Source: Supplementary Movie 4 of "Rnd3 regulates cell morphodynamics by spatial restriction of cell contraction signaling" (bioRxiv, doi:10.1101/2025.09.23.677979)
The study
The authors film cultured A431 cells migrating spontaneously on fibronectin-coated glass and ask how signals of Rho-family GTPases, including Rnd3, relate in space and time to protrusion and retraction of the cell edge. They use TIRF microscopy, which detects fluorescence close to the glass, where the cell is attached.

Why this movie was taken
It is the control for matching movies of mCitrine-tagged Rnd3. The unperturbed cell expresses, at low level, mCitrine alone without Rnd3 (green, labelled Control) and mCherry as a volume marker (magenta, labelled Volume marker). Neither reports GTPase activity. In this single merged panel, overlap of the two colours looks white. The volume marker is used to find the cell edge and as the reference for the green signal. Frames are 20 s apart (3 per min); the printed clock runs from 00:00 to 59:40 min:s. Scale bar 10 µm.

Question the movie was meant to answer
How does the cell edge move over time, and how is the control signal distributed relative to the volume marker as it moves?

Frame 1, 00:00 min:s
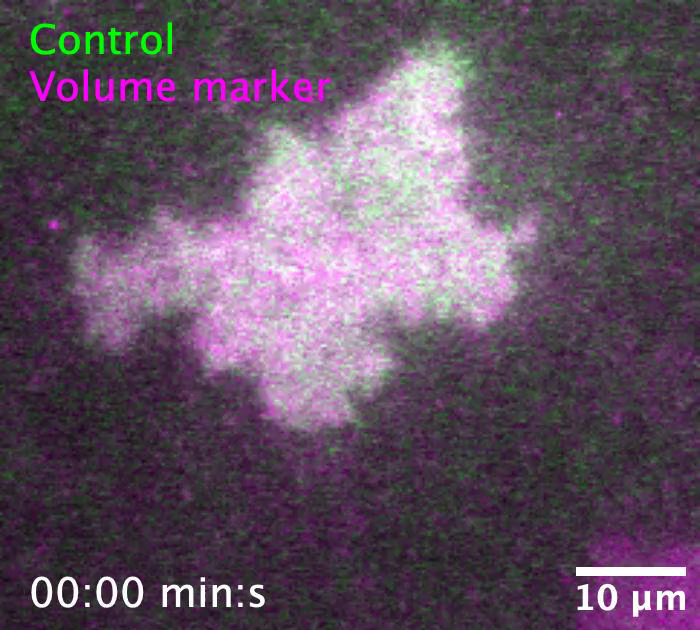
This A431 cell, from a human epidermoid carcinoma line, is attached to fibronectin, probably through integrins, and is spread without one dominant front. Its attached surface spans roughly 40 µm and sends broad lobes in several directions, with concave edges between them, plus one narrow projection. A still frame cannot tell which lobes are advancing and which are remnants of retraction.

In migrating cells generally, Rac and Cdc42 drive actin polymerisation that pushes the edge outward, while Rho activates myosin contraction that pulls it back. Rnd3, an atypical GTPase that stays GTP-bound, is known to oppose Rho signalling. Here mCitrine carries no Rnd3, so it should diffuse through the cytosol much as mCherry does. The movie therefore tests what edge movement alone does to such a signal, through changes in cytosol volume near the glass.

At the start, mCitrine and mCherry largely coincide out into the lobes, with no consistent mCitrine rim along the edge. mCitrine is relatively stronger in parts of the largest lobe, and mCherry in the cell centre. These mild differences probably reflect noise, uneven illumination or the differing TIRF depths of the two colours rather than signalling. Part of what is probably a neighbouring cell, mainly mCherry-positive, lies some distance away.

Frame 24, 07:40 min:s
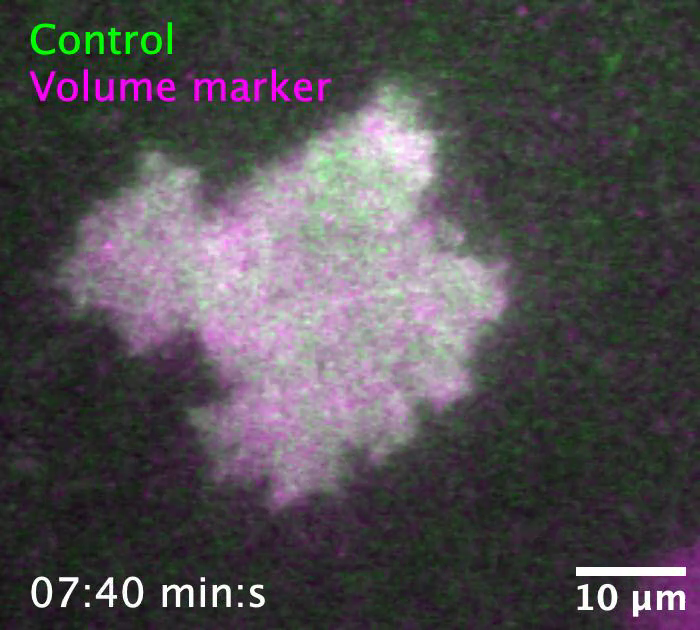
The cell is protruding on the side opposite its largest lobe and from its side lobe while the largest lobe shrinks, so its attached area shifts and grows by about 16% without a stable front. The lobe opposite advanced about 6 µm by 04:00, at roughly 3 µm/min in its fastest phase, then stalled at its tip. The cleft toward the neighbouring lobe filled by 4 to 5 µm over the same minutes, mostly by 02:40. Meanwhile, the largest lobe pulled back steadily, by 4 to 6 µm at its tip and some 3 µm along one flank.

The side lobe reshaped strongly: it swelled sideways by 6 to 7 µm up to 03:20 while its tip drew in, then thrust that tip out by about 6 µm between 03:40 and 05:00. The cell also filled the bay beneath it by 01:20, reopened it by 05:00, and pushed out a small lobe beside the bay. This probably reflects local switching between actin-driven protrusion and myosin-driven or adhesion-limited retraction, though neither is labelled here.

mCitrine enters the new lobes together with mCherry and forms no lasting rim at advancing or retracting edges, as expected for free cytosolic proteins. Its relative excess in the largest lobe persists away from the edge, so it is unlikely to reflect edge signalling.

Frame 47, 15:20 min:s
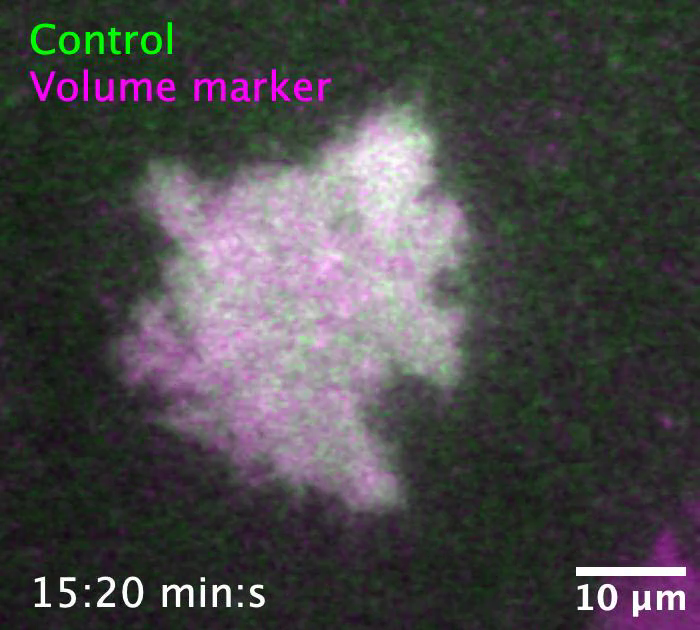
The cell keeps reversing its edge locally: as the side lobe collapses, a new lobe bursts out just beneath it. The side lobe draws in slowly at first, then by about 4 to 5 µm between 10:20 and 12:40 and some 2 µm more afterwards, leaving a narrow projection that may mark a lingering adhesion. Between 11:20 and 12:40 the bay below advances 5 to 6 µm, about 4 µm/min, then nearly stalls. Actin polymerisation probably drives this burst. On the far flank the cell retreats by 4 to 5 µm from about 10:00 and, after 12:40, opens a deep notch, probably through local contraction and adhesion release, leaving the lower tip as a pointed remnant. Retraction dominates, so the cell loses about 14% of its attached area.

The new lobe is relatively mCherry-rich without an mCitrine rim. The largest lobe's mCitrine excess weakens a little but persists, at about 10% above the cell's median ratio. The haze around the cell has the same bias, relatively richer in mCitrine on the largest lobe's side and in mCherry on the other, so uneven illumination is a good candidate for both regions, although cell depth could add to it. Modest ratio differences thus arise without Rnd3.

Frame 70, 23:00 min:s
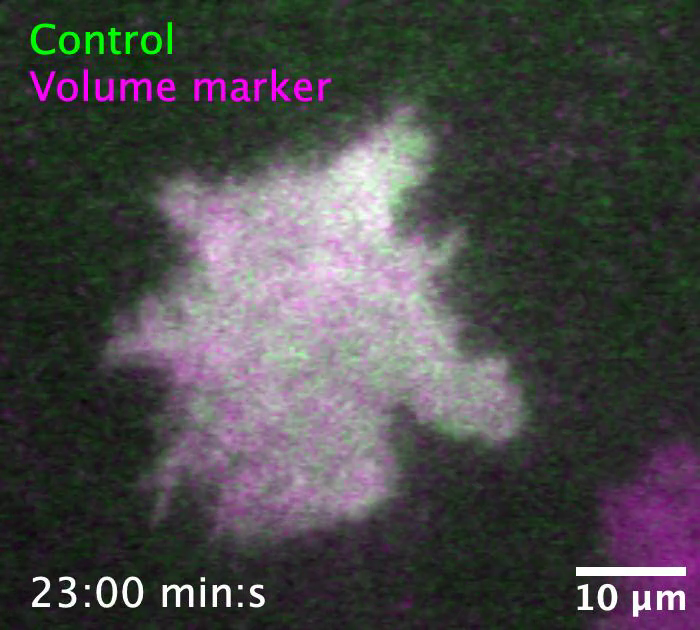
The cell is redistributing its attached area again: it spreads along its lower side and pushes out a lobe beside the notch while the far flank withdraws. That lobe first elongates as a point, by about 4 µm up to 18:00, pauses, and after 20:20 broadens into a rounded end, probably as actin assembly spreads sideways. The lower edge advances 3 to 4 µm beside its pointed remnant, partly through fine prongs. The remnant's tip hardly moves, so spreading overtook it rather than growing from it. The bay beneath the old side lobe deepens by about 5 µm up to 19:20, then refills almost completely by 23:00, another local reversal.

On the flank beside the largest lobe, the edge begins to recede next to the lobe near 19:40, and the withdrawal extends along the flank after 21:40, reaching up to about 5 µm and leaving a thin projection. Another spike remains where the lower corner retreats. Both are probably retraction fibres held by adhesions, after contraction or detachment nearby.

mCitrine accompanies mCherry into the rounded lobe without a leading rim. Its relative excess rises to about 15% in the narrowing largest lobe, including its retreating flank, while the opposite lower flank stays mCherry-rich although it advances; uneven illumination would give this fixed arrangement without any signalling. The neighbouring mCherry-positive cell advances independently.

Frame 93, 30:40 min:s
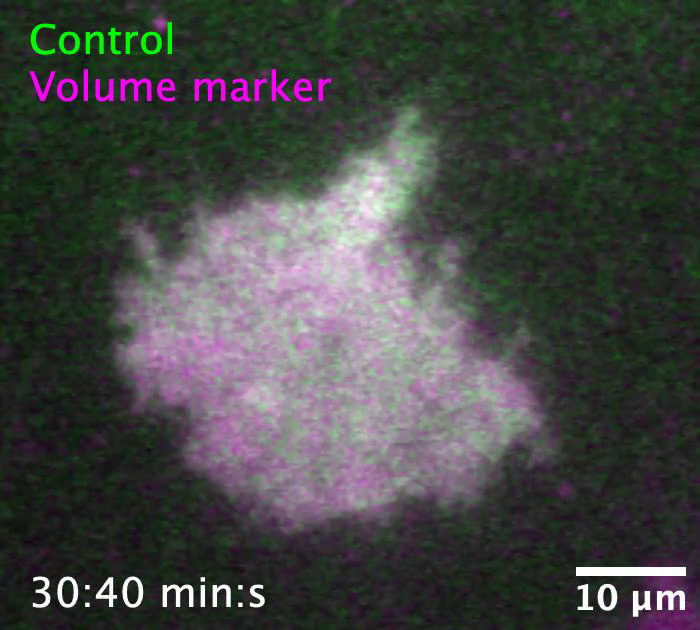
The cell is filling in its concave edges and becoming more compact, with the narrowing largest lobe as its main remaining projection. Two bays on opposite sides fill mostly between 24:20 and 25:40: the one above the newer side lobe advances about 4 µm, and the notch beside the rounded lobe some 5 µm, then creeps further. Actin assembly probably drives both, so protrusion is not confined to one front. The rounded lobe meanwhile sharpens to a point, then is absorbed as the body widens.

Retraction helps to round the cell too. The corner left by the old side lobe pulls in by 4 to 5 µm by 25:40, just as the bay next to it fills, and the lower corner recedes by about 2 µm, its spike gone by 24:20, consistent with adhesion release. A last, smaller advance, after 29:20, pushes the lower flank near that corner out by about 2 µm.

mCitrine forms no rim during either filling or retraction. Its excess stays in the narrowing lobe, whereas mCherry is relatively stronger along the far flank, including the newly advanced edge; illumination or cell depth could explain both. The neighbouring cell now loses nearly all its visible attached area, by retracting or lifting off.

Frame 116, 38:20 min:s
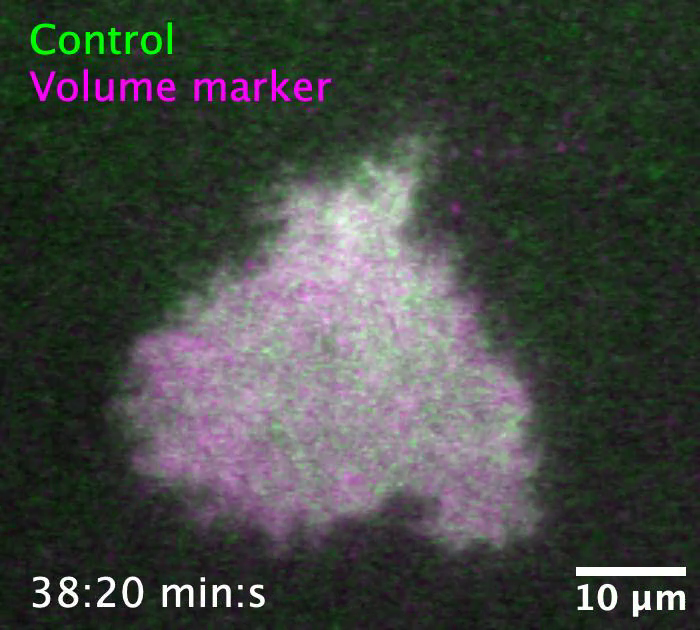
The cell loses the edge it had just gained between the side lobe and the largest lobe, then regains ground elsewhere, so its compact shape was only transient. This edge recedes about 6 to 7 µm, mostly by 33:20, probably through local contraction and adhesion release. It leaves a pointed remnant that soon fades and, for a while, a narrow side lobe. During this retraction the lower flank on the same side already advances by about 3 µm, so neighbouring stretches of edge move in opposite directions at once. After 34:40 protrusion becomes more widespread: the retracted edge partly refills, by about 2 µm, and the notch beneath the side lobe fills by 3 to 4 µm, mostly after 36:40. Across the cell, the lower corner widens outward by some 4 µm, mainly from 34:40, beside a notch that deepens because its own edge stays put. The largest lobe shortens and its tip dims, consistent with thinning or lifting from the glass.

mCitrine still forms no rim. The flank around the side lobe stays mCherry-rich and the largest lobe mCitrine-rich through both retraction and advance, so the ratio follows position more than edge direction, which favours illumination or cell depth over signalling.

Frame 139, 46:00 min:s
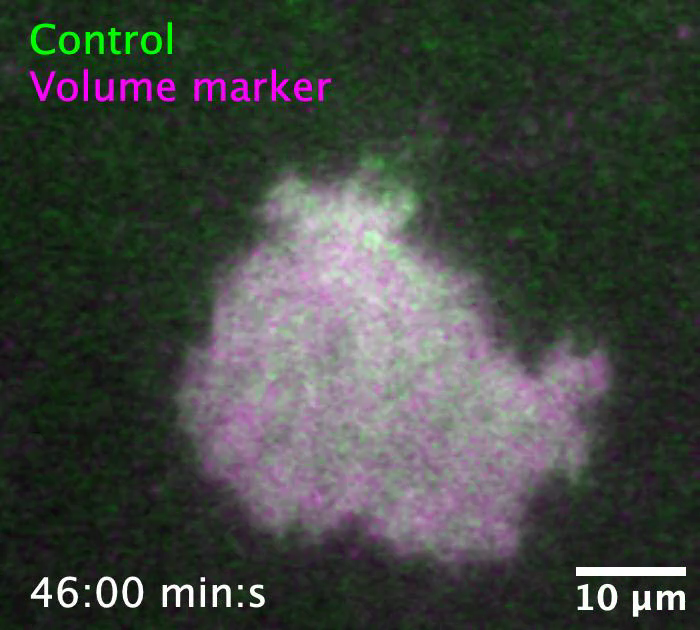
The cell now moves its attached area away from the side lobe, pairing retraction there with protrusion on the opposite side, its most front-to-back behaviour for some time. The side lobe withdraws about 5 µm, mostly by 41:00, and rounds off, probably as contraction pulls on releasing adhesions. Across the cell, protrusion starts only as this ends: the edge above the lower corner advances 4 to 5 µm between about 40:40 and 43:40. By 44:40 it splits into two prongs, and the narrow upper one broadens into a lobe by 46:00, probably through actin assembly spreading around a held tip. A bulge beside the largest lobe forms by 42:20 and is lost again. The lower notch fills by 4 to 5 µm, mostly between 42:20 and 45:00, while the largest lobe shortens and widens.

mCitrine still forms no rim. The side lobe's mCherry excess weakens as its edge leaves the most mCherry-rich place, while the attached area remaining nearby keeps its ratio, so the change fits a pattern fixed in the field better than a signal released by retraction. The new lobe is also somewhat mCherry-rich, so the pattern is not a simple gradient from one flank to the other.

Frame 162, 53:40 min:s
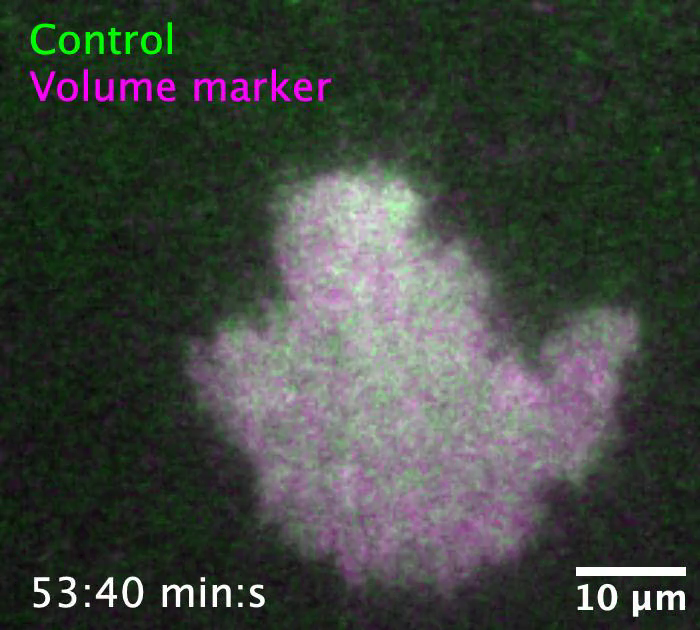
The cell breaks its rounded outline again, mainly by local retraction that carves lobes out of attached area already there. The flank between the largest lobe and side lobe recedes about 5 µm, steadily from about 49:00 to 53:20. The flank below the side lobe, after a small advance, withdraws some 4 to 5 µm, mainly between 50:00 and 52:20. The side lobe's tip barely moves, so the lobe stands out because its flanks withdrew, not because it advanced. Stronger adhesion there, with contraction alongside, could explain this, but neither is labelled.

Protrusion runs in parallel. The lower notch fills by 48:40 and that edge keeps advancing, while the lobe across the cell extends thin prongs, then broadens into a longer, rounded lobe by 53:40, its tip about 5 µm further out, probably as actin assembly fills between them. The largest lobe's ragged tip also fills in.

mCitrine forms no rim along the opening bay or the growing lobe. Its excess stays at the largest lobe's tip, and the growing lobe remains mCherry-rich.

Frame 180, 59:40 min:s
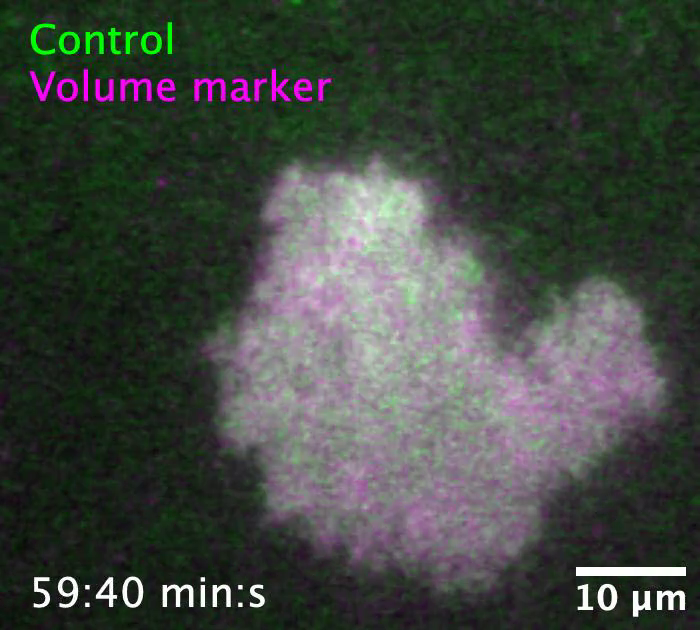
The cell reverses its last change: the flank it had withdrawn beside the side lobe refills, so that lobe merges back into a broader edge. The bay toward the largest lobe fills by 2 to 3 µm, mostly between 54:40 and 57:40, probably through actin assembly. The side lobe's tip recedes about 2 µm, mainly by 55:40, leaving a small spike. If strong adhesion held this tip earlier, it was short-lived. The flank below it does not refill.

Across the cell, the growing lobe first extends short prongs, fills slowly below them after 55:40, and then bursts: its outer flank advances some 4 µm, mostly after 57:40, and its tip moves forward by about 3 µm, turning a narrow lobe into a broad one. Protrusion thus persists longest here, though without organising the cell around a single front. The attached area ends about a third larger than at the start.

mCitrine forms no rim at either advancing edge. The refilled flank is slightly mCherry-rich, the growing lobe's tip becomes more balanced, and the largest lobe stays mCitrine-rich. Over the hour these regional ratios stayed largely tied to places in the field while the edge came and went, so uneven illumination explains them better than edge movement, and no consistent edge signal appeared.

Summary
This A431 cell crawls on fibronectin by protruding and retracting its edge locally, probably through actin assembly on one side and myosin contraction with adhesion release on the other. None of these was labelled. It starts multilobed (00:00). By 12:40, one lobe has advanced at roughly 3 µm/min and a bay has filled at about 4 µm/min, while the side lobe has collapsed and a new one has appeared beneath it. The cell then fills opposing bays (24:20–25:40) and becomes compact, except for its narrowing largest lobe (30:40). It loses part of that gain by 33:20. By 41:00 it has retracted on the side-lobe flank, and it then protrudes opposite. There, prongs broaden into a lobe that keeps growing to 59:40, while the other flank withdraws and partly refills.

Many gains are reversed, yet over the hour the attached area grows by about a third and its centre shifts about 13 µm, first away from the starting largest lobe, then, after about 38 min, away from the side lobe. mCitrine accompanies mCherry throughout, as expected for two freely diffusing proteins.

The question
The edge moves in local bursts of several micrometres over one to a few minutes, often followed by a stall or reversal, with longer-lasting protrusion only late, in the final lobe. The movie shows this clearly (12:40, 25:40, 33:20, 46:00–59:40).

For this cell, the control signal follows the volume marker. mCitrine forms no consistent rim at advancing or retracting edges. Regional differences of about 10–25% remain: the largest lobe is mCitrine-rich throughout, and other flanks are mCherry-rich. They stay largely at the same places in the field as the cell moves past, and the haze around the cell is biased the same way, so uneven illumination is the likeliest source, with cell depth perhaps adding to it. Both signals dim by a similar fraction, so bleaching explains little. Once this fixed pattern is allowed for, the displayed mCitrine-to-mCherry ratio is only about 2–3% higher at retracting than at protruding edges; in a matching Rnd3 movie the same comparison gives about 1.14 against 0.74. These are display values from one cell each, so weak or brief edge enrichment still needs raw ratios from many cells.

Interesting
First, narrow tips often precede broad protrusion: the lobe beside the notch starts as a point at 18:00 and is rounded by 23:00, and prongs fill into lobes at 44:40–46:00 and by 53:40. The pointed lower remnant at 15:20 does not do this; the edge beside it advances while its tip stays put. Held adhesions may seed actin assembly in some tips. I am moderately sure of the sequence, not the cause; imaging paxillin with F-actin, then locally inhibiting Arp2/3, would test it.

Second, the cell relocates about 13 µm in an hour without a lasting single front, keeping a similar direction for some 20–30 minutes before turning. A weak directional bias, or chance, could explain this. I am confident of the displacement but not of a bias; tracking many cells and comparing their edge maps with a random-walk model would separate these.

Third, the colour ratio is patterned even without Rnd3, and the pattern belongs more to the field than to the cell. I am fairly sure of this and less sure whether excitation intensity or TIRF depth differs across the field; imaging a uniform two-dye reference, varying the TIRF angle and moving the same cell to another part of the field would tell.

